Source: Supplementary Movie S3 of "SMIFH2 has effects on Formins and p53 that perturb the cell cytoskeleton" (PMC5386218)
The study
The authors treat cultured human cells with SMIFH2, a small molecule used to block Formins (proteins that polymerise actin), and examine how the cells respond over time. They also ask whether p53, a transcription factor that controls cell-cycle arrest and apoptosis, plays a part in the responses.

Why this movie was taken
It is part of the dose testing. Most of the study uses 25 µM SMIFH2; here all cells receive 50 µM. Four panels, labelled in the frames: U2OS (top left), 293T (top right), HCT116 WT (bottom left) and HCT116 p53-/- (bottom right), the last lacking p53. Cells sit on gelatin-coated multiwell plates. The images are greyscale transmitted light, apparently phase contrast with a 20x objective, with no fluorescent marker. The methods give one frame every 5 min; the printed clock runs from 00:00 to 13:00, which fits hours:minutes over 157 frames. No scale bar and no untreated control panel are shown.

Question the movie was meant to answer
How do the cells look and behave over time in 50 µM SMIFH2, and does this depend on the cell line or on whether p53 is present?

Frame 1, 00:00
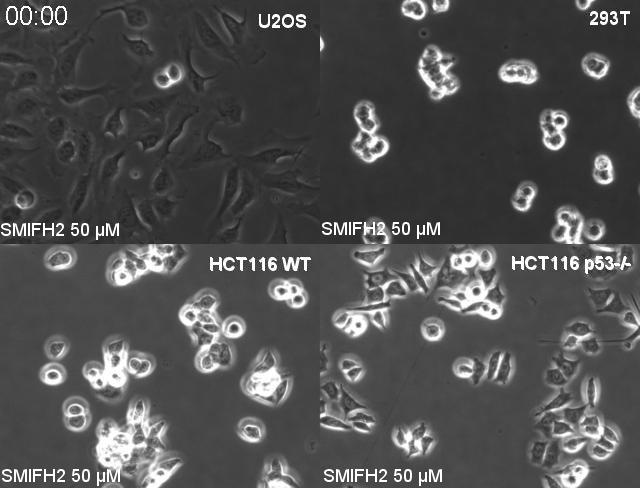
These four human cell populations hold their shape through a balance of integrin adhesion to the gelatin, actomyosin tension and a cortical actin shell. Formins feed that system: their FH2 domains nucleate and elongate the unbranched actin filaments used in stress fibres, filopodia and the cytokinetic ring. SMIFH2 targets the FH2 domain, although later work showed it also inhibits some myosins, so effects at 50 µM need not come from formins alone. The HCT116 pair tests whether p53, which can impose arrest or apoptosis under stress, alters the outcome.

At clock zero the lines already differ. U2OS cells are well spread, thin enough to look dark in phase, with tapered protrusions; one refractile pair is probably finishing division, and a lone round cell may be mitotic or loosely attached. 293T cells sit in small, rounded, thick clusters with little spreading. This line adheres weakly, but an early drug effect cannot be excluded, since the interval since SMIFH2 addition is not given. HCT116 WT cells form compact, partly piled-up islands with many rounded cells, whereas p53-/- cells are more often flat and angular or spindle-shaped. That starting difference in spreading must be considered before crediting later contrasts to p53.

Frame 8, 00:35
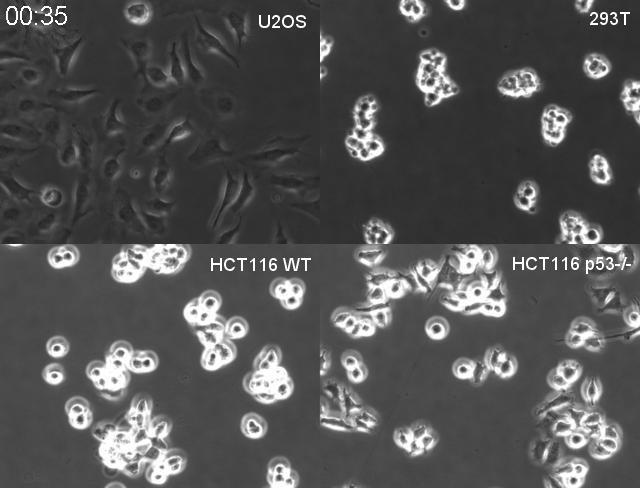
Adhesion is failing against the tension that cells were holding, so they draw inward. In HCT116 WT, most of the angular cells at island edges and the isolated angular cell become round and refractile within about 20 to 35 minutes, while staying attached. The p53-/- cells do the same, though many in the larger groups are still angular, in keeping with their flatter start. A response within minutes and without p53 makes a p53 transcriptional programme an unlikely trigger. Weakened stress fibres and adhesions are more plausible; SMIFH2 at 30 µM also lowers fibroblast traction within 10 minutes (PMC8121067), so passive recoil may add to active contraction.

293T outlines become knobbly with small spherical blebs, probably where membrane lifts from a weakened cortex. In the largest WT mound, one cell loses its bright rim and swells into pale blebs, possibly early membrane failure.

U2OS cells resist best, and many narrow into spindles. The refractile pair flattens within about 20 minutes, so late division and some spreading still succeed. Another U2OS cell rounds between 00:00 and 00:05, too abruptly for ordinary mitotic rounding. Vehicle-treated U2OS cells in the study's companion movie stay spread over this hour, so handling alone is an unlikely cause in that line.

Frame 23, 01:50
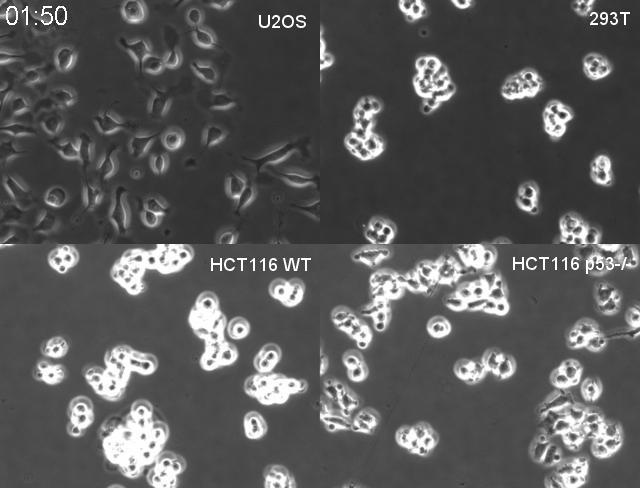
U2OS cells are now losing their grip too, so their earlier resistance was a delay, not protection. From about 00:50 their thin bodies shorten and thicken, and by 01:50 most are small and refractile, several tethered by thin tails. Thin, dark sheets of cytoplasm stay on the gelatin where cells were spread, so the body retracts faster than every adhesion can release. One cell's trailing protrusion gathers between 01:15 and 01:50 into a round knob on a thread, probably without a nucleus. Residual contraction or passive recoil could each pull the body in. The two round U2OS cells stay round for 75 minutes without dividing, and the abruptly rounded one shows a central nucleus-like body, favouring retraction over mitosis.

HCT116 WT islands draw into tighter, piled masses, and isolated cells turn from smooth to lobed by about 01:05. Many p53-/- groups become lobed as well, though flatter cells persist. The lobes are probably blebs; in other cells blebs retract in 1 to 2 minutes (PMC4632591), whereas these remain from frame to frame, as if the cortex inside them is not rebuilt. Next to the largest WT mound, the pale cell now has a grainy body under a faint dome, which suggests swelling death. Other cells stay intact, and 293T clusters change little.

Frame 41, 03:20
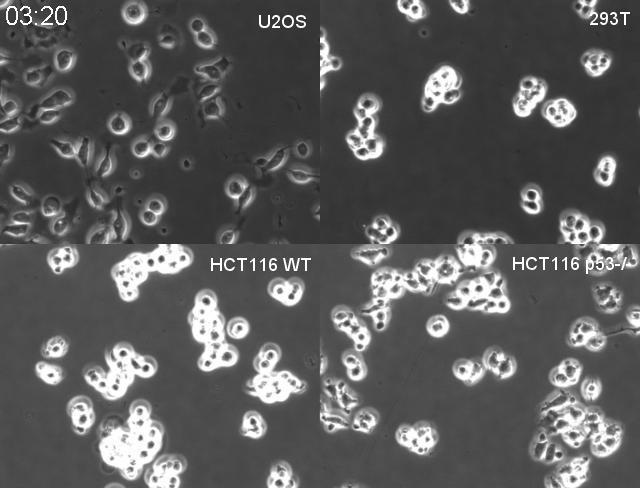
293T cells are now losing their grip on the gelatin while holding on to each other. The largest cluster draws into a compact, thicker mass, mostly between 02:05 and 02:35. A neighbouring clump swings abruptly into a new orientation between 03:05 and 03:20, as if its last anchor had slipped. Cell-cell contacts and residual cortical tension probably round the clusters once adhesion weakens, although fluid motion could have turned the clump. One 293T pair absorbs its bleb between 02:10 and 02:55 and becomes smooth, so bleb recovery is possible but takes far longer than usual.

U2OS retraction continues cell by cell: more bodies become spherical, and the last long, spread cells shorten around 03:05 to 03:20. Their leftover cytoplasm shrinks in places from flat sheets to small dark beads, some of them apparently cut off from any cell body. Several spindles persist, so adhesion fails unevenly.

HCT116 WT cells become more distinct within their islands. The p53-/- groups barely change, keeping both their angular cells and their blebs for the whole 90 minutes. Such still blebs fit a cortex that cannot contract them, or cells already losing metabolic support. The contrast between the lines still matches their different starts, and widespread disintegration is not evident.

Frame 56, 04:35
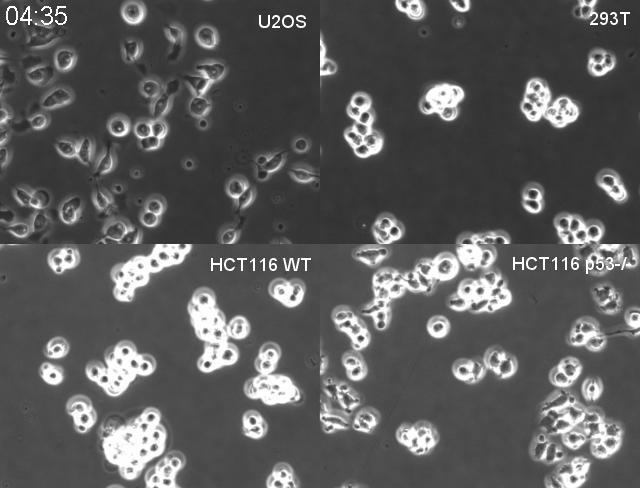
Attachment is now so weak in 293T that whole clusters pivot as units while their cells stay joined. A small clump tilts gradually, then flips to the opposite slant between 04:10 and 04:20. Two neighbouring clusters come into contact by about 03:45 and stay together, and the largest keeps compacting and turning. These uneven movements support substrate slippage, though fluid drift could supply the push.

U2OS cells still shift and gather, and several spindles remain, so some adhesion survives. The U2OS cell with a knob takes it back into its body between 03:20 and 04:20 and becomes one round outline. It began as a single cell whose protrusion had rounded up, so this is recovery of its own cytoplasm, not failed cytokinesis.

In HCT116 WT, one ragged island pulls in its edges and becomes a smooth mound, extending the earlier compaction. In p53-/-, most groups hardly change, but one large lobed cell becomes a smooth sphere at about 04:00 to 04:15 as the lobes around its rim disappear. An isolated round p53-/- cell loses its bleb at the same time. The shared timing points to blebs being absorbed or merging, rather than mitotic rounding. Neither HCT116 line shows widespread disintegration.

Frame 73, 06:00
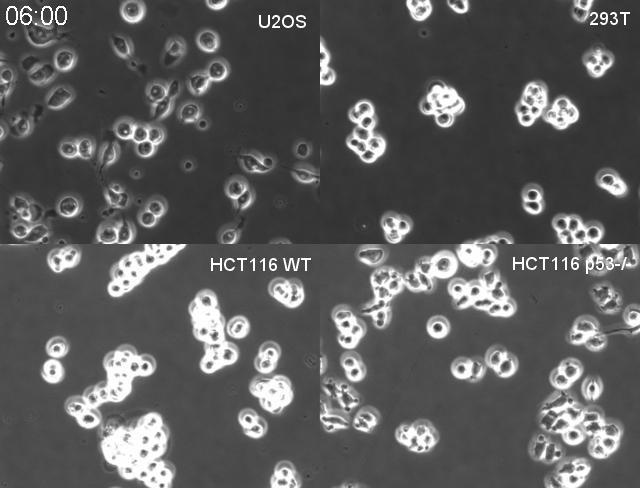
HCT116 WT islands are behaving like loosely anchored droplets: cell-cell cohesion and residual cortical tension reshape them as grip on the gelatin fails. The elongated mound holds its form until about 05:20, then gathers into a near-round ball by 05:45, a sudden change that suggests a last anchor let go. Meanwhile a neighbouring island extends a chain of cells from about 05:20 and touches a small clump by 06:00. Residual motility or passive rolling could each explain this, so not all movement is inward.

Isolated WT cells take back blebs they had carried for more than four hours; the largest is gone by 05:40. Membrane-to-cortex attachment may be recovering slowly, although neither cell respreads.

In p53-/-, an upper cluster also loosens and stretches, and more cells round, but angular ones persist in the large group. The big smooth sphere stays undivided. Because it smoothed from a lobed state, as the isolated WT cells now do, it need not be mitotic.

More U2OS cells become round, including a formerly angular pair, though a few spindles remain. 293T clusters shift only slightly. Widespread fragmentation is still absent.

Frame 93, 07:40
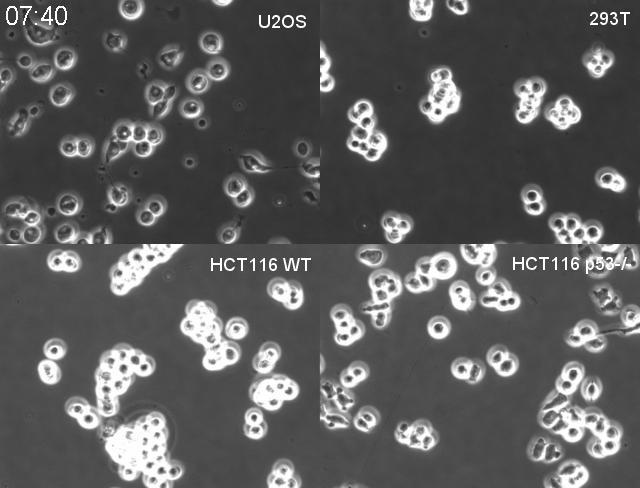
Islands are now loosening as well as compacting, so cell-cell cohesion is not a one-way force. In p53-/-, an upper cluster stretches into a chain, then separates into smaller groups between 07:25 and 07:40. Weakened junctional actin, uneven remaining anchors or fluid drag could each pull it apart. In a lower p53-/- cluster, one cell swells a smooth, dark bleb from about 06:50, which stays and grows.

In HCT116 WT, the chain swings away from the small clump it had touched, clearing it by about 06:50, then thickens beside its parent island. A faint contour that had hugged the largest mound expands into a wide dome between 07:25 and 07:45, while the mound itself keeps its outline. A giant, fluid-filled membrane blister could do this; an optical fringe from the tall mound is less likely but not excluded. A small refractile cell group drifts past from 06:35 to 07:05, showing that some cells are detached and fluid movement is real. The near-round ball also broadens, so rounding was not its stable endpoint.

More U2OS spindles become round, though one keeps a long, thin tether reaching toward a cell at the field edge. The largest 293T cluster elongates as cells protrude at one end, by rearranging or tipping over. The large p53-/- sphere remains undivided, some angular p53-/- cells persist, and most cells keep their outlines.

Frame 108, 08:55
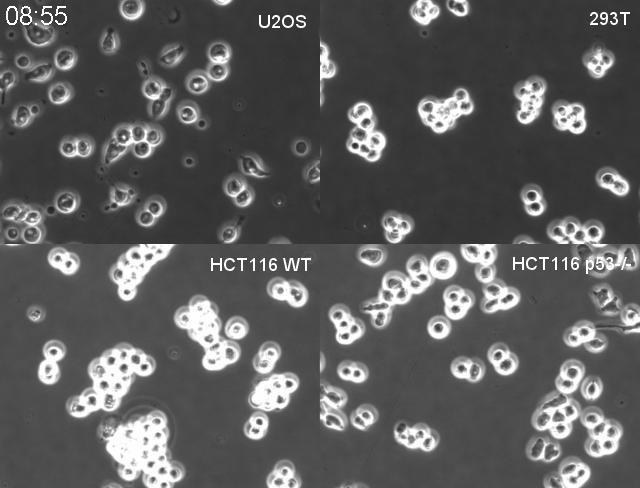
Loss of substrate grip now lets the cell groups turn, separate and rejoin while most cells keep their outlines. In p53-/-, two parts of the upper chain touch again by 08:55, so the earlier separation was not permanent. A nearby group swings downward by 08:30 and back by 08:40, more like pivoting on a remaining anchor than directed migration. The largest 293T cluster tips its protruding cells sideways, steadily rather than in one jump, while the other clusters shift little.

In HCT116 WT, a small pair joins the island's narrow end by about 08:40. A small refractile body drifts past the attached cells, so fluid flow may drive some contacts. The wide dome around the largest mound persists.

The U2OS tether is lost at about 08:05, leaving a short tail, and one compact cell becomes teardrop-shaped. A thread can break and a weakly held cell can tilt passively, so these changes do not prove active force. U2OS outlines otherwise change very little over half an hour, unlike those of the constantly moving vehicle-treated cells in the companion movie. Arrested or dying cells would look this still.

The dark bleb in the lower p53-/- cluster is larger by 08:55. More angular p53-/- cells smooth and round, narrowing the contrast with WT. The large sphere still has not divided.

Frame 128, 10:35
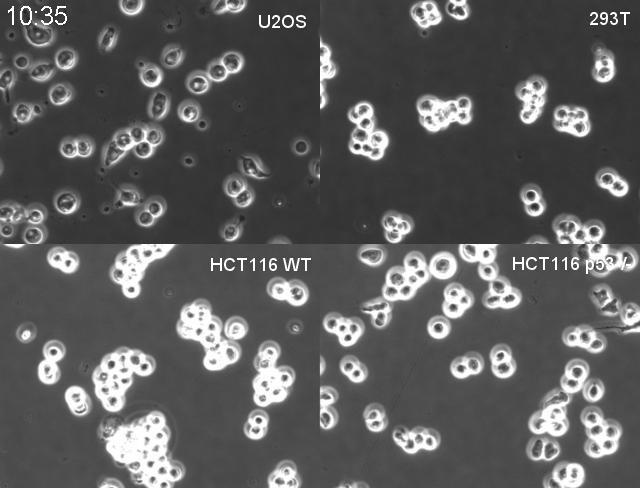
Cohesion between cells is now holding small groups together, but the joins between groups are made and broken repeatedly. In HCT116 WT, the pair that had joined an island's narrow end stays in contact until about 10:00 and is separate by 10:20, leaving a more compact parent. The nearby broad island meanwhile moves into contact with the pair above it by 09:45 and remains joined. Weak, immature junctions would allow both outcomes, with drifting refractile bodies showing that fluid can supply some of the push.

293T clusters pivot without breaking: one has turned by 09:10, another between 09:45 and 10:20. A U2OS pair swings round, and an elongated U2OS cell draws in to a smooth oval and parts from its round neighbour. A few tapered U2OS cells still hold their shape, so some adhesion survives.

More p53-/- cells round, although angular ones persist. In the lower cluster, the cell with the dark bleb loses much of its bright rim from about 09:35 and turns grainy, as expected if its membrane is failing. A grainy, pale cell also lies beside the largest WT mound, so probable swelling death occurs with and without p53. The large sphere stays undivided. Most other cells remain unfragmented, which does not show that they are alive.

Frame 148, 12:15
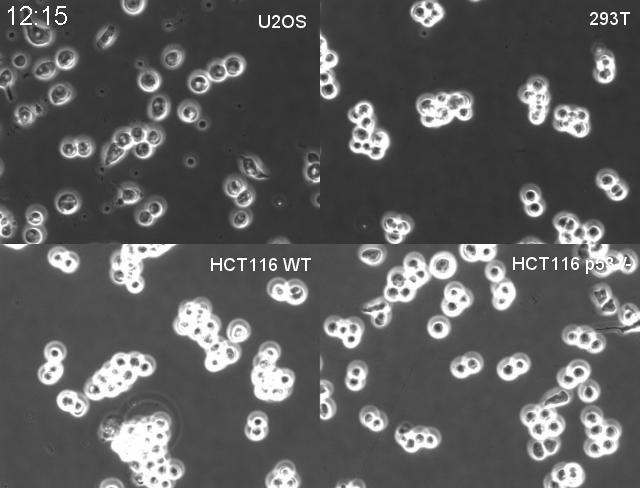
Cells are still rearranging within groups they no longer anchor firmly, so weak substrate grip and moderate cohesion persist without recovery. In p53-/-, a piled group spreads into distinct round cells between 11:25 and 11:40, then meets the pair below, while its long angular neighbour stays angular. One nearby pair swings back and forth and another turns steadily, as passive pivoting would predict. A trio packs into what looks like two cells by 12:00, probably by overlapping.

One HCT116 WT island straightens toward a neighbouring pair, touches it around 12:00 and is separate by 12:15. The largest 293T cluster fills in its waist. Several U2OS cells lose their tapers, though a few keep them.

Beside the largest WT mound, the grainy cell of low refractility stays unchanged, as a lysed cell would. The wide dome around that mound rises further between about 10:55 and 11:45, behaving more like a membrane blister than a fixed halo. In p53-/-, the paling cell of the lower cluster lies under a similar faint dome by 12:15. The same pattern in both lines suggests a swelling death that does not need p53. Elsewhere cells keep their outlines but show almost no shape change of their own, and no division is seen, so arrest and death cannot be told apart.

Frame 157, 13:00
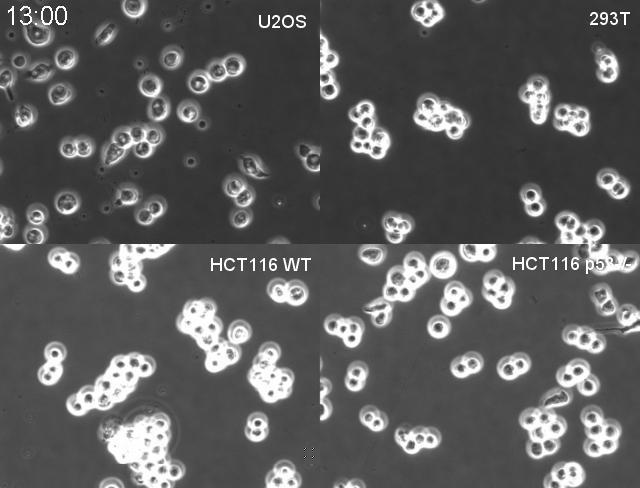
After 13 hours, the cells still lack firm substrate grip but keep enough cohesion for groups to reshape without dispersing. In p53-/-, an overlapping group opens into distinct cells by 12:20, then packs with the cell above into one compact cluster by 13:00. An HCT116 WT pair meets an island's narrow end around 12:30 and stays in line with it. The largest 293T cluster tilts from about 12:40, its cells still joined.

One U2OS cell becomes darker and regains tapered ends from about 12:45. Tilting on a loose anchor could explain this, as could slight spreading or loss of volume. At the field edge, a small, dark, tapered body moves back and forth with the round cell it is attached to; it probably is retracted cytoplasm carried along, not a cell respreading.

The dome around the WT mound changes little, and the grainy WT cell and the pale p53-/- cell remain without recovery. Rounding, weak anchorage and individual probable deaths occur in both HCT116 lines, so p53 is not required for them. Some angular p53-/- cells persist, but their flatter start prevents crediting that to p53 loss. Most cells keep whole outlines and almost fixed shapes. A stalled cell and a recently dead one can look alike in phase contrast, so intact outlines do not establish viability.

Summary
Adherent cells stay flat when integrin adhesions and formin-built actin bundles resist tension. In 50 µM SMIFH2 that balance fails in all four lines. Angular HCT116 cells retract by 00:35, with or without p53. U2OS cells narrow into spindles, then shorten from about 00:50, leaving cytoplasm on the gelatin; by 03:20 most are rounded or tapered. 293T cells bleb, compact between 02:05 and 02:35, and later pivot as clusters.

Blebs last for hours instead of the usual 1 to 2 minutes (PMC4632591), then many smooth. From 03:20 cell-cell cohesion outlasts substrate grip, and islands gather, part and rejoin, partly pushed by fluid. After the initial U2OS pair no division is evident. One WT cell pales and swells in the first hour or so, and one p53-/- cell does so from 06:50 to 12:15. Weakened stress fibres and adhesions are the probable cause of rounding, but loss of myosin force, other off-target effects or toxicity could contribute.

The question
All four lines lose spreading and do not recover in 13 hours, with or without p53. Cell line affects the course: U2OS changes most because it starts flattest, 293T least because it starts round, and HCT116 mainly compacts and reshapes its islands. The p53-/- cells lag, but largely converge with WT by 10:35; their flatter start could explain that.

Companion U2OS movies give a reference. Vehicle-treated cells stay spread, move and divide; cells in 25 µM retract, most strongly at about 03:00 to 06:00, and largely respread by about 10:00. At 50 µM refractility instead reaches a plateau by about 07:00, and shapes become almost fixed. The lasting collapse is therefore not handling, and dose separates it from the transient response, at least in U2OS. The authors' legend calls the outcome p53-independent cell death, and a review reports the same above 25 µM (PMC10218792). The movie supports lasting collapse and shows probable lysis in a few cells; without a viability marker it cannot show how many of the intact, still cells are dead, or tie death to formins.

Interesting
First, isolated HCT116 WT cells are lobed at 03:20 and smooth by 06:00, and many p53-/- groups smooth by 10:35, yet neither respreads. mDia1 and Arp2/3 build most cortical actin (PMC4110400), so slow Arp2/3-based repair might smooth blebs without restoring adhesion; dying cells that simply lose pressure are an alternative. The smoothing is clear and its cause uncertain. Live actin and myosin reporters with a death dye would separate these.

Second, one large p53-/- cell smooths into a sphere by about 04:15 and stays so until 13:00. It was lobed beforehand, and an isolated p53-/- cell smooths at the same time, so bleb absorption is more likely than mitotic arrest. Histone and membrane reporters would test this.

Third, swelling death may be the visible route: a grainy WT cell, a blister-like dome around its mound, and a similar p53-/- cell hours later. I am fairly confident that the two cells swell and pale, and unsure of the dome. A membrane-impermeant dye with caspase inhibition would distinguish lysis from apoptosis, and washout would show whether the still cells can recover.

